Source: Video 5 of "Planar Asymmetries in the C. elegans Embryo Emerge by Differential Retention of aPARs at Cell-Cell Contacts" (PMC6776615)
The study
The authors film early C. elegans embryos around the 6- to 8-cell stage, when left-right symmetry is broken, and ask how flow of the contractile actomyosin cortex relates to where polarity proteins sit at the cell surface and at cell-cell contacts. They compare wild type with RNAi embryos and mutants.

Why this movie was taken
It shows a pac-1(xn6) mutant embryo. PAC-1 is a RhoGAP that inactivates the GTPase CDC-42. Green is NMY-2::GFP (non-muscle myosin II heavy chain); magenta is mCherry::PAR-6 (an anterior/apical polarity protein). Single panel, left side of the embryo, spinning disk confocal, shown as a projection of apical sections. The cells are not labelled in the frames; the study concentrates on the cell ABpl. The clock (h:min:s) runs from 00:00:00 to 00:10:00, with 61 frames, about 10 s apart; time is relative to completion of division of the cell ABp. Scale bar 5 µm.

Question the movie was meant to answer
In an embryo mutant for pac-1, how do cortical myosin and PAR-6 distribute and move over time at the cell surface and at cell-cell contacts?

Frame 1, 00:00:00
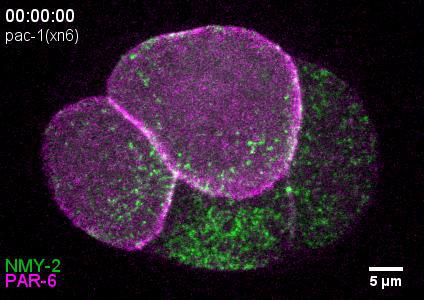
The left side of this early embryo is a small group of cells, each bounded by an actomyosin cortex that NMY-2 contracts and along which it can drive flow. The cells are unlabelled, but from their arrangement the anterior one is probably ABal, the large dorsal one ABpl, the ventral one EMS and the posterior one P2.

In wild-type embryos, E-cadherin recruits PAC-1 to cell-cell contacts, where it is thought to switch off CDC-42. Active CDC-42, which binds PAR-6, is then left mainly on the contact-free apical surface (PMC13015541). Without PAC-1, contacts should keep active CDC-42 and hold PAR-6, so the mutant tests whether cortical flow and myosin patterning change when that inside-outside distinction is lost.

ABp has just finished dividing, and PAR-6 lines the ABal-ABpl contact and the borders of ABpl with its posterior and ventral neighbours, at nearly twice the level of ABpl's open surface. Part of that brightness comes from viewing two apposed membranes edge-on. The presumed EMS-P2 contact carries little PAR-6, but EMS and P2 also carry little on their surfaces, so this need not reflect weaker retention at that contact.

Myosin is sparse over ABpl's surface, with scattered foci mainly near its ventral and anterior edges, while EMS carries a dense mesh of foci. ABpl's cortex has therefore not assembled a strong contractile network; whether it flows needs later frames.

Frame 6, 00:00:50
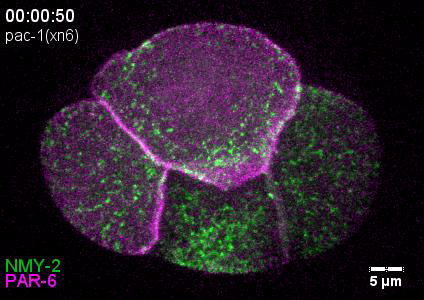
ABpl is rebuilding a contractile cortex after division, and unevenly. NMY-2 foci multiply in its ventral-posterior region and along its anterior margin, while the central dorsal surface stays nearly bare. Because foci appear and vanish between time points, this looks more like local assembly than a clear, coherent flow, though a slow ventral drift is possible.

ABpl's surface is also mechanically active. A small bulge forms at its posterior-dorsal edge by 40 s and is smoothed out by 50 s, when a larger lobe has pushed out anteriorly beyond a row of myosin foci. These are probably blebs, where pressure lifts membrane off the cortex. Ventrally, ABpl becomes angular where it meets EMS and P2, suggesting changing tension at these contacts.

In EMS, the myosin mesh thins and retreats ventrally, away from ABpl. PAR-6 stays on AB-cell contacts throughout; its broad band at the ABpl-EMS border is probably a tilted contact seen partly face-on, rather than new recruitment.

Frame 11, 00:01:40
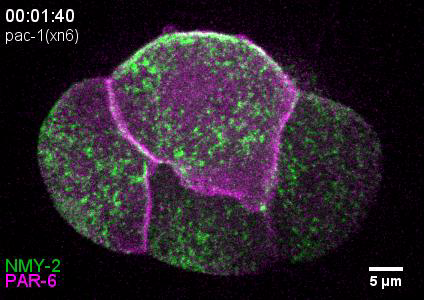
ABpl is now reassembling contractile cortex across most of its surface while spreading ventrally. NMY-2 foci grow larger and denser anteriorly, ventrally and, from about 1:20, along the dorsal margin, leaving a shrinking myosin-poor patch in the centre. The most prominent ventral cluster reshapes but roughly holds its position, which argues against the slow ventral drift I suggested earlier.

ABpl's posterior-ventral corner meanwhile pushes between EMS and P2, lengthening its contact with P2. This advancing region carries PAR-6 but few NMY-2 foci, so myosin is not moving forward with the edge. Probably protrusion, or pressure from contraction elsewhere, drives the advance.

EMS becomes polarised beneath it: NMY-2 falls by about half in its posterior part but holds its level anteriorly. An anterior-directed loss of this kind is known from EMS as it enters its own division (PMC8484649), so EMS is probably preparing to cleave rather than simply relaxing.

The anterior lobe is absorbed as the contour rounds up, fitting a bleb rebuilding its cortex. ABal then swells dorsally beside ABpl, and small PAR-6-positive, myosin-poor bulges appear on ABpl's dorsal edge, suggesting rising cortical tension. PAR-6 persists at AB-cell contacts throughout.

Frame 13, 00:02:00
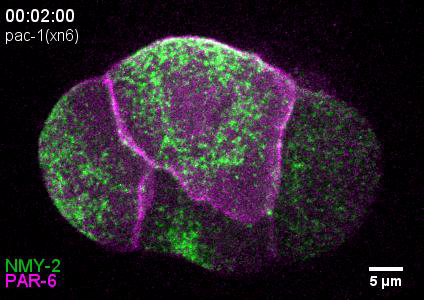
ABpl now carries a much denser contractile cortex, arranged as a broad belt of small NMY-2 foci around a central patch that stays myosin-poor with diffuse PAR-6. I described this patch as shrinking, but it persists with sharper edges; whether it reflects local inhibition of myosin or cell geometry is unclear. A narrow anterior line of foci stands out at 1:50, bordering a sparse zone that fills with fine foci by 2:00. That fits a cortex boundary left by a bleb, with new cortex assembling beyond it. The dorsal bulges flatten too, one gaining NMY-2 at its rim first.

The belt is not only filling in place. By 1:50-2:00 its dorsal, posterior and ventral foci shift together by roughly 0.7-1.6 µm in 10 s, all ventrally and, dorsally and posteriorly, also anteriorly, while P2's cortex hardly moves. Coherent cortical flow has therefore started.

ABpl's ventral-posterior lobe rounds out and advances another 1-2 µm over EMS, still with few foci. EMS is beginning to divide: it gathers myosin into one cluster ahead of a nearly myosin-free posterior half, and its ventral outline flattens there, marking the forming cleavage furrow. The ABal-EMS contact tilts, which probably explains its broader PAR-6 band.

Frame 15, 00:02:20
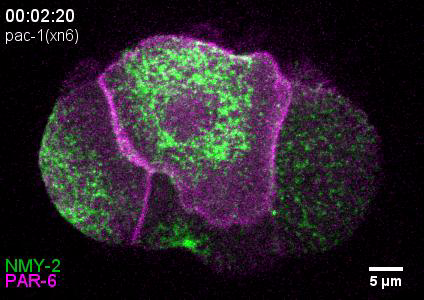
ABpl's cortex is contracting and flowing as a connected network. NMY-2 foci merge into larger, brighter clusters, and dorsal and posterior foci stream ventrally and anteriorly at roughly 5-10 µm per minute. The belt's ventral and anterior limits hardly move, while the central patch shrinks from about 9 to 6 µm. The movement therefore converges on the centre but unevenly, with a clear ventral-anterior bias; loss of foci at the margins could contribute.

The retreat leaves a strip several micrometres wide beside P2 with diffuse PAR-6 but almost no foci. By 2:20 a PAR-6-lined bulge protrudes at ABpl's posterior-dorsal corner, just past where the myosin-rich edge ends in a notch. It is probably a bleb driven by contractile pressure through weaker cortex. The ventral lobe also broadens over EMS, still myosin-poor.

EMS is now in cytokinesis. Its NMY-2 cluster compacts at the bottom of a deepening ventral indentation, between a wedge beside ABal, the prospective MS, and a rounded, myosin-poor part beside P2, the prospective E. PAR-6 remains on AB-cell contacts despite this reorganisation.

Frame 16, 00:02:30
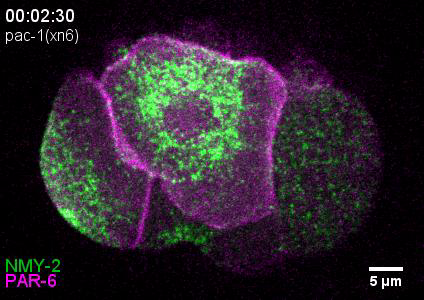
ABpl's myosin network keeps drawing together into a compact ring. Its outer edge pulls away from the anterior-dorsal margin, where foci lay close to the edge 10 s earlier, and moves about 1-2 µm further from P2. Foci also cluster densely on the ring's anterior side. The central patch narrows slightly from top to bottom but hardly in width, so most of the inward movement is now at the outer edge. That fits contraction of a connected network, with turnover of foci possibly contributing.

Cortex outside the ring yields. ABpl's ventral lobe fills out over the dividing EMS and its anterior flank loses its concave bend, while the posterior-dorsal notch becomes shallower. ABal swells dorsally into a PAR-6-edged, myosin-poor lobe as NMY-2 brightens at its opposite, ventral-anterior edge, probably because pressure displaces cytoplasm toward weaker cortex.

EMS's furrow ingresses: its NMY-2 spreads into a short band along the indented edge as the cleft rises toward ABpl. ABpl's lobe therefore lies at the opening groove; in wild-type embryos ABpl extends a lamellipodium into this groove (PMC8484649). PAR-6 stays on AB-cell contacts and does not yet visibly concentrate with the contracting ring.

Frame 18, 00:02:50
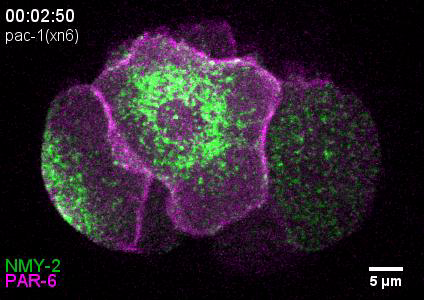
ABpl's myosin network is still contracting, with the same ventral-anterior bias. The ring's posterior edge shifts about 2-2.5 µm anteriorly, while the ABpl-P2 contact follows by only about 1 µm, and dorsal foci move ventrally at about 4-5 µm per minute. The central patch shifts too, and its small size now includes a few NMY-2 foci. Part of the shift belongs to the whole cell. Small foci return to the cleared strip beside P2 and to the upper ventral lobe, so cortex probably reassembles behind the retreating network.

EMS has cleaved. Its furrow myosin leaves view, and a deep cleft now separates a narrow wedge beside ABal, probably MS, from a rounded, nearly myosin-free cell beside P2, probably E. ABpl's ventral lobe protrudes past a pinched neck into the space between them, so the division gives it a path.

Uneven tension reshapes the rest of ABpl. Its P2 contact bends inward beneath a rounded posterior-dorsal lobe, and the dorsal notch smooths at 2:40 and then deepens. A faint rounded neighbour comes into view behind the dorsal edge.

In ABal, NMY-2 withdraws from the centre toward the anterior-ventral margin, and the dorsal lobe rounds down. PAR-6 remains at AB-cell contacts without clearly following either myosin network.

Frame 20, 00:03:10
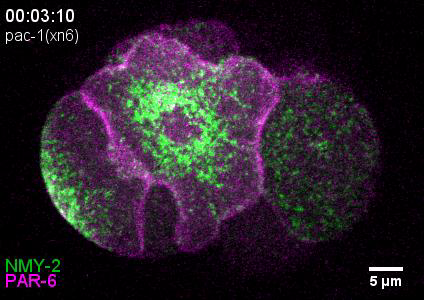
ABpl's myosin network keeps moving ventrally and anteriorly while it draws in. Dorsal and posterior foci travel at roughly 4-9 µm per minute toward the ring, and the whole ring, with its myosin-poor centre about 5 µm across, moves about 1-1.5 µm toward the ventral cells. The flow is thus directional as well as convergent, although part of the shift comes from the cell changing shape as P2 presses in. NMY-2 clumps on the ring's anterior-dorsal side, while its ventral side loosens and sends foci into the base of the ventral lobe.

That lobe narrows to a tip by 3:00, then rounds into a finger reaching about 2.5 µm farther into the groove between the presumed MS and E, as its posterior shoulder retracts. Such an extension into the EMS cleavage groove precedes ABpl's ventral migration in wild-type embryos (PMC8484649). ABpl's anterior-dorsal corner also advances against ABal, and its dorsal surface splits into rounded lobes. All these advancing regions are PAR-6-positive and myosin-poor, so contraction may push cytoplasm into weak cortex; for the finger, actin-driven protrusion is at least as likely.

P2 bulges further into ABpl, and ABal's NMY-2 concentrates ventrally. Contact PAR-6 persists.

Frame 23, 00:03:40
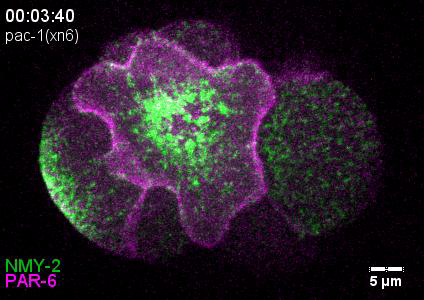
ABpl's myosin network now nearly closes its ring into a compact cluster. The myosin-poor centre stays in place while coarse NMY-2 clumps break it up, starting at 3:30. Dorsal foci still move ventrally and posterior foci anteriorly at about 4-5 µm per minute, while ventral foci barely move, so the flow remains convergent and biased toward the ventral-anterior side; foci assembling inside the ring could also help fill it. Foci that reach the posterior-dorsal cortex at 3:20 are mostly gone by 3:40, consistent with inward movement or disassembly.

As the network tightens, ABpl's myosin-poor periphery spreads. The anterior-dorsal corner rounds into a lobe over ABal, which bulges into ABpl below it. The ventral finger between the presumed MS and E loses its neck by 3:30, then becomes a broad-based lobe whose tip lies about 2 µm farther posterior. Pressure from central contraction and local actin assembly could both drive these advances.

PAR-6 still lines AB-cell contacts and covers the myosin-depleted surface. From about 3:20 it is also modestly brighter within the myosin cluster than around it, the first hint that some apical PAR-6 is gathering there.

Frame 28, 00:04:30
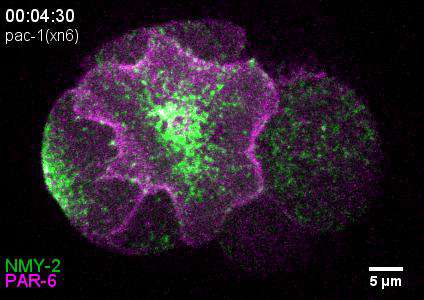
ABpl's myosin network keeps compacting, and its dense core shifts about 2 µm ventrally and posteriorly as the posterior foci draw in. A hollow about 2 µm wide survives in the core, so the ring has tightened without fully closing. Inward movement slows to about 1-2 µm per minute. Ventrally, looser foci trail toward the lobe between MS and E. From about 4:10, fine foci, some in roughly radial streaks, repopulate the cleared dorsal cortex, probably as new cortex assembles there and is pulled toward the core.

ABpl becomes star-shaped. Its dorsal lobe narrows to a peak, a wedge pushes 1-2 µm farther into ABal, and the P2 contact sharpens into a V. These pointed corners and concave sides suggest inward pull on contacts or bulging neighbours, so pressure-driven blebbing alone no longer explains the outline. The ventral lobe's tip swings back anteriorly, while the ventral end of the ABal-EMS-daughter contact moves anteriorly.

PAR-6 persists at AB-cell contacts, where a few NMY-2 puncta now appear. It also accumulates inside the myosin core, reaching about 1.6 times the surrounding ABpl surface, so part of ABpl's PAR-6 still gathers apically with the contracted network although contacts retain theirs.

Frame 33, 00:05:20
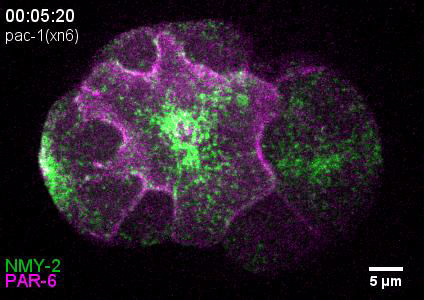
ABpl's contractile network slows to a gentle ventral drift of about 1 µm and now tightens mainly on its ventral side. The dense NMY-2 core keeps its PAR-6-containing hollow open, while the loose ventral foci condense into a second clump joined to it by 5:20. PAR-6 in the core is now about 1.3-1.8 times the surrounding surface, and it has moved ventrally with the myosin. Around this hub, fine foci repopulate the ventral lobe and posterior-dorsal cortex, fitting inward contraction balanced by new assembly at the edges.

ABpl's ventral lobe broadens to about 7 µm. Its neighbours press smooth, rounded, myosin-poor faces into it: ABal anteriorly and a dorsal-anterior cell, probably another AB descendant, leaving ABpl's dorsal peak as a PAR-6-bright arm. The P2 contact also softens from a V to an arc, favouring P2's bulging over a pull at one point.

A round NMY-2 patch about 2 µm wide comes into focus beside ABpl's posterior-dorsal corner at 5:10-5:20. It is smoother than the cortical foci, so it may be a midbody remnant from ABp.

P2 gathers NMY-2 into an elongated band across its surface at 5:10-5:20, possibly an early cytokinetic band or just a contractile pulse. PAR-6 remains on AB-cell contacts.

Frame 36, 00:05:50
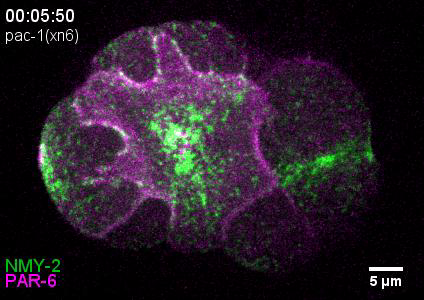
P2 is entering cytokinesis: its NMY-2 band narrows from a diffuse zone into a tight, nearly cell-wide line, while the rest of its surface loses foci. By 5:50 the outline notches at the band's posterior end, so this is a cleavage furrow rather than the pulse I left open. It should separate C (dorsal) from P3 (ventral). P2 normally divides after EMS, and here EMS cleaved about three minutes earlier, so the ventral cells flanking ABpl's lobe are MS and E.

ABpl's network shifts about 1 µm ventrally and loosens. After compacting at 5:40, its core resolves into two clumps, and its hollow still carries PAR-6 at about 1.6 times the surrounding level. Dorsal-posterior foci fade, and the round NMY-2 body there brightens at 5:30 and then dims, while a short streak forms in the ventral lobe, perhaps cortex aligned under tension.

NMY-2 also becomes more conspicuous as beads along ABpl's contacts with ABal and its dorsal neighbours, overlapping PAR-6. Contact myosin may be rising, although edge-on membranes make both signals look brighter.

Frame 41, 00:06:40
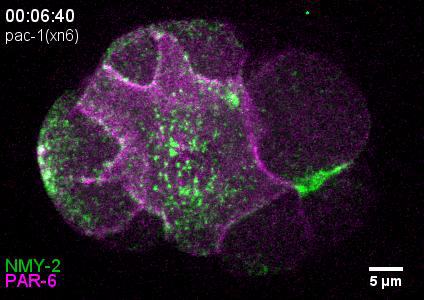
ABpl's contractile network is now coming apart. Its two-clump core opens into a lacy ring by 6:10, breaks into curved strings at 6:20, and by 6:40 leaves separate small NMY-2 foci scattered over the central and ventral cortex, some drifting ventrally. Myosin disassembly plus relaxation would explain this, ending the long contraction phase. PAR-6 enrichment in the core fades with it, from about 1.6 to 1.3 times the surrounding surface, so the mutant's apical PAR-6 patch is weak and depends on, or at least coincides with, the compact network. The round NMY-2 body at ABpl's posterior-dorsal corner brightens again at 6:10 and stays there, as a midbody remnant from ABp would.

P2's furrow constricts: its NMY-2 band shortens from about 14 to 8-9 µm and thickens, while the posterior notch deepens. As the presumptive C side rounds up, it pushes ABpl's dorsal-posterior contact anteriorly, and ABpl's pointed corner follows the furrow about 3 µm posteriorly. ABpl also spreads over the presumed MS as its own network loosens, so strong central contraction is not needed for this advance. PAR-6 stays on AB-cell contacts, but not along the furrow.

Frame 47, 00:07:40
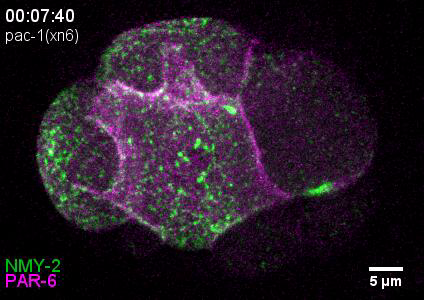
ABpl's network does not simply fall apart, as I suggested. Its NMY-2 foci rejoin at 6:50 into arcs around a hollow about 4-5 µm wide, thicken on one side at 7:10, then break into sparse puncta by 7:40. Weak contractile pulses within an overall relaxation would explain this. Meanwhile fine foci populate the anterior cortex, once mainly PAR-6, and the ventral lobe becomes densest, probably through local assembly more than transport from the core.

ABpl changes from a star to a rounded polygon: its anterior-dorsal corner retracts and its ventral contacts straighten. A bright PAR-6 line now crosses the base of its dorsal arm, so that arm may be closing off or may be a neighbour's face. The posterior-dorsal NMY-2 focus persists, compacting into a short streak.

P2's furrow closes to about 4 µm, nearly completing the C-P3 division, and ABpl's contact with presumptive C straightens. PAR-6 still lines the AB-cell contacts despite myosin dispersal, so a compact central network is not needed to keep it there.

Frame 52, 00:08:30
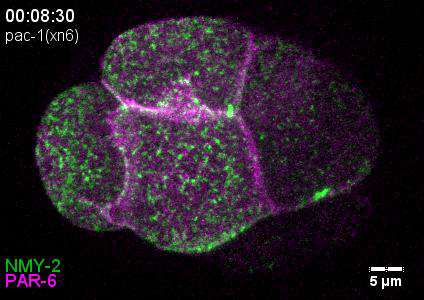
ABpl's cortex switches from coarse, pulsing clusters to a fine, nearly even meshwork as the cell rounds up. Its central NMY-2 clumps shrink by 8:00 and the remaining strings fade by 8:20. By 8:30 small foci cover most of the surface, including the ventral lobe, whose tapered outline fills into a smooth convex arc. ABal and the dorsal cell change in parallel, as foci spread across their formerly myosin-poor faces. This shared shift probably reflects preparation for the next AB division, expected a few minutes after P2's, although no spindle or chromosome marker confirms it.

ABpl's dorsal border straightens, and the PAR-6-rich dorsal arm shortens from about 8 to 5 µm as the dorsal cell, now seen as one rounded cell on both sides of it, closes over it. That fits a retracting ABpl extension or a tilted contact.

P2's furrow myosin shrinks to about 3 µm, suggesting near-complete closure, and presumptive C regains fine foci. ABpl's posterior-dorsal focus now sits exactly at the junction with the dorsal cell and C. As a remnant of the ABp midbody it would mark the dorsal cell as ABpl's sister, ABpr. PAR-6 remains on AB-cell contacts.

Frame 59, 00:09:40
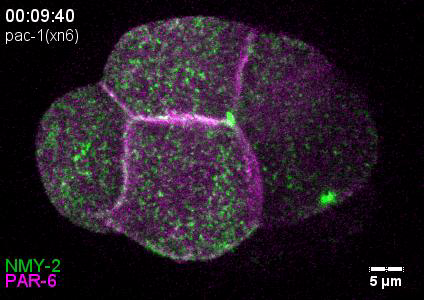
ABpl is rounding up more fully, with its cell contacts becoming taut and simpler, consistent with the mitotic entry I proposed. Its ABal border changes from an inward curve flanked by PAR-6 into a nearly straight line. Its posterior-ventral corner retracts about 2–2.5 µm, leaving a rounded shoulder against presumptive C. The PAR-6-rich dorsal patch shrinks steadily into the ABpl–dorsal cell contact, so it was probably a thin overlapping extension or tilted contact being drawn in or turned edge-on.

ABpl's fine meshwork does not stay even. NMY-2 foci thin out anteriorly and centrally but persist posteriorly and ventrally, some briefly aligning in dorsal-ventral streaks around 9:20–9:30. Local turnover or posterior cortical movement could explain this; no cleavage furrow forms.

Between C and P3, furrow NMY-2 compacts into a spot about 2 µm across, probably a closed ring or midbody. ABpl's junctional focus also persists. Contact PAR-6 remains as the cells reshape.

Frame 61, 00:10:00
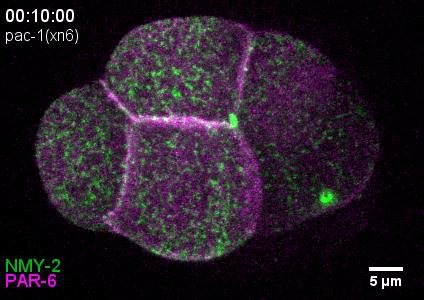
ABpl remains rounded, with a fine, turning-over cortex. Its brighter posterior NMY-2 foci dim and thin into a loose dorsal-ventral column, leaving a PAR-6-diffuse, myosin-poor strip beside presumptive C. ABal's central foci also disperse into a more even scatter, so both cells look like they are remodelling locally rather than flowing. No furrow or spindle-linked band forms, so mitotic entry remains an inference.

Between C and P3, the compact NMY-2 bar rounds up into a spot about 2-2.5 µm across, with a dark notch that gives it a horseshoe shape. That suggests a midbody ring turning partly face-on, the residue of completed ingression, though it lies near the resolution limit. ABpl's junctional focus stays put, compatible with a midbody remnant from ABp.

PAR-6 still lines the AB-cell contacts, now with NMY-2 interspersed, especially dorsally. The ABpl-dorsal cell contact is nearly three times as bright as ABpl's surface, the ABal contact about two times and the C contact about 1.6 times. PAR-6 stayed at contacts while ABpl's network built, contracted and dispersed, consistent with loss of PAC-1 keeping CDC-42 active there; its patch within the myosin core was only temporary.

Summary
Myosin contracts ABpl's cortex, and PAR-6 marks polarity on its surface and contacts. Without PAC-1, CDC-42 should stay active at contacts and hold PAR-6 there (PMC13015541); CDC-42 itself is not imaged. Cell names are inferred.

After ABp division, ABpl carried sparse NMY-2 foci. By 2:00 they formed a belt around a myosin-poor centre and flowed ventrally and anteriorly while converging, giving a compact cluster by 3:40. EMS divided meanwhile: its furrow formed at 2:00 and by 2:50 MS and E were separate, with ABpl sending a myosin-poor finger between them, as wild-type ABpl does (PMC8484649). ABpl's periphery became lobed and star-shaped, probably through protrusion, contractile pressure and indentation by neighbours.

The cluster moved further ventrally, loosened from 5:50 and was scattered foci by 6:40. Weaker reclustering followed. By 8:30 ABpl had a fine meshwork and was rounding up, perhaps for mitosis. P2 furrowed from 5:10 and had nearly closed by 8:30. As ABpl came to lie more ventrally, a dorsal neighbour, probably its sister ABpr, spread into view.

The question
In this pac-1 mutant, NMY-2 still assembles into a strong network on ABpl, which flows and contracts. From 1:50 to about 3:10, dorsal and posterior foci move roughly 4-10 µm/min, mostly ventrally and anteriorly, while the network's ventral and anterior edges hold: the flow is convergent but directional. It slows after 3:40 and the network disperses by 6:40. The wild-type movie has a similar ring around a myosin-poor centre and similar inward speeds, so these do not need PAC-1. Contacts carry little distinct NMY-2 early, and more beads after about 5:20.

PAR-6 behaves differently. It stays on AB-cell contacts throughout: ABpl's contacts are about 1.7-1.9 times its surface at 0:00 and 1.6-2.8 times at 10:00, against about 1.1-1.3 early and 0.9-1.1 late in wild type. In the wild type, PAR-6 builds a broad central cap within the myosin ring, about 1.9 times its surroundings from 3:00 to 6:30. In the mutant only a smaller patch forms, from about 3:20; it peaks at 1.6-1.8 times near 4:40, moves ventrally with the network and fades by 7:00. Thus PAC-1 loss separates strong cortical flow from normal PAR-6 clearing from contacts. Limits: one embryo per genotype, edge-on membranes, display scaling and a faster clock in the mutant embryo.

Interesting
1. Flow looks near normal but the apical PAR-6 cap is weak and short-lived. Contacts may hold back PAR-6 that flow would otherwise deliver, or active CDC-42 spread over the whole cortex may dilute it. Confidence is moderate for the difference, low for the cause. Test by single-molecule tracking or photoconversion of contact PAR-6, with and without myosin activity.

2. PAR-6 is uneven among ABpl's contacts: at 10:00 the contact with the dorsal cell is brightest, ABal's intermediate and C's faintest. Two PAR-6-rich AB membranes meet at the first two, but only one at C, so membrane number may explain much of this; contact age, tilt or neighbour identity could add to it. Confidence is moderate. Test against a membrane marker in 3D, in both genotypes.

3. A round NMY-2 body sits at ABpl's posterior-dorsal corner from about 5:10 and ends at the junction of ABpl, the dorsal cell and C. A similar body takes that place in the wild type, so it is probably ABp's midbody remnant, a possible cue for contractility or later spindle orientation. Confidence is fairly high for identity, low for function. Test with a midbody marker, lineage tracing and laser ablation.

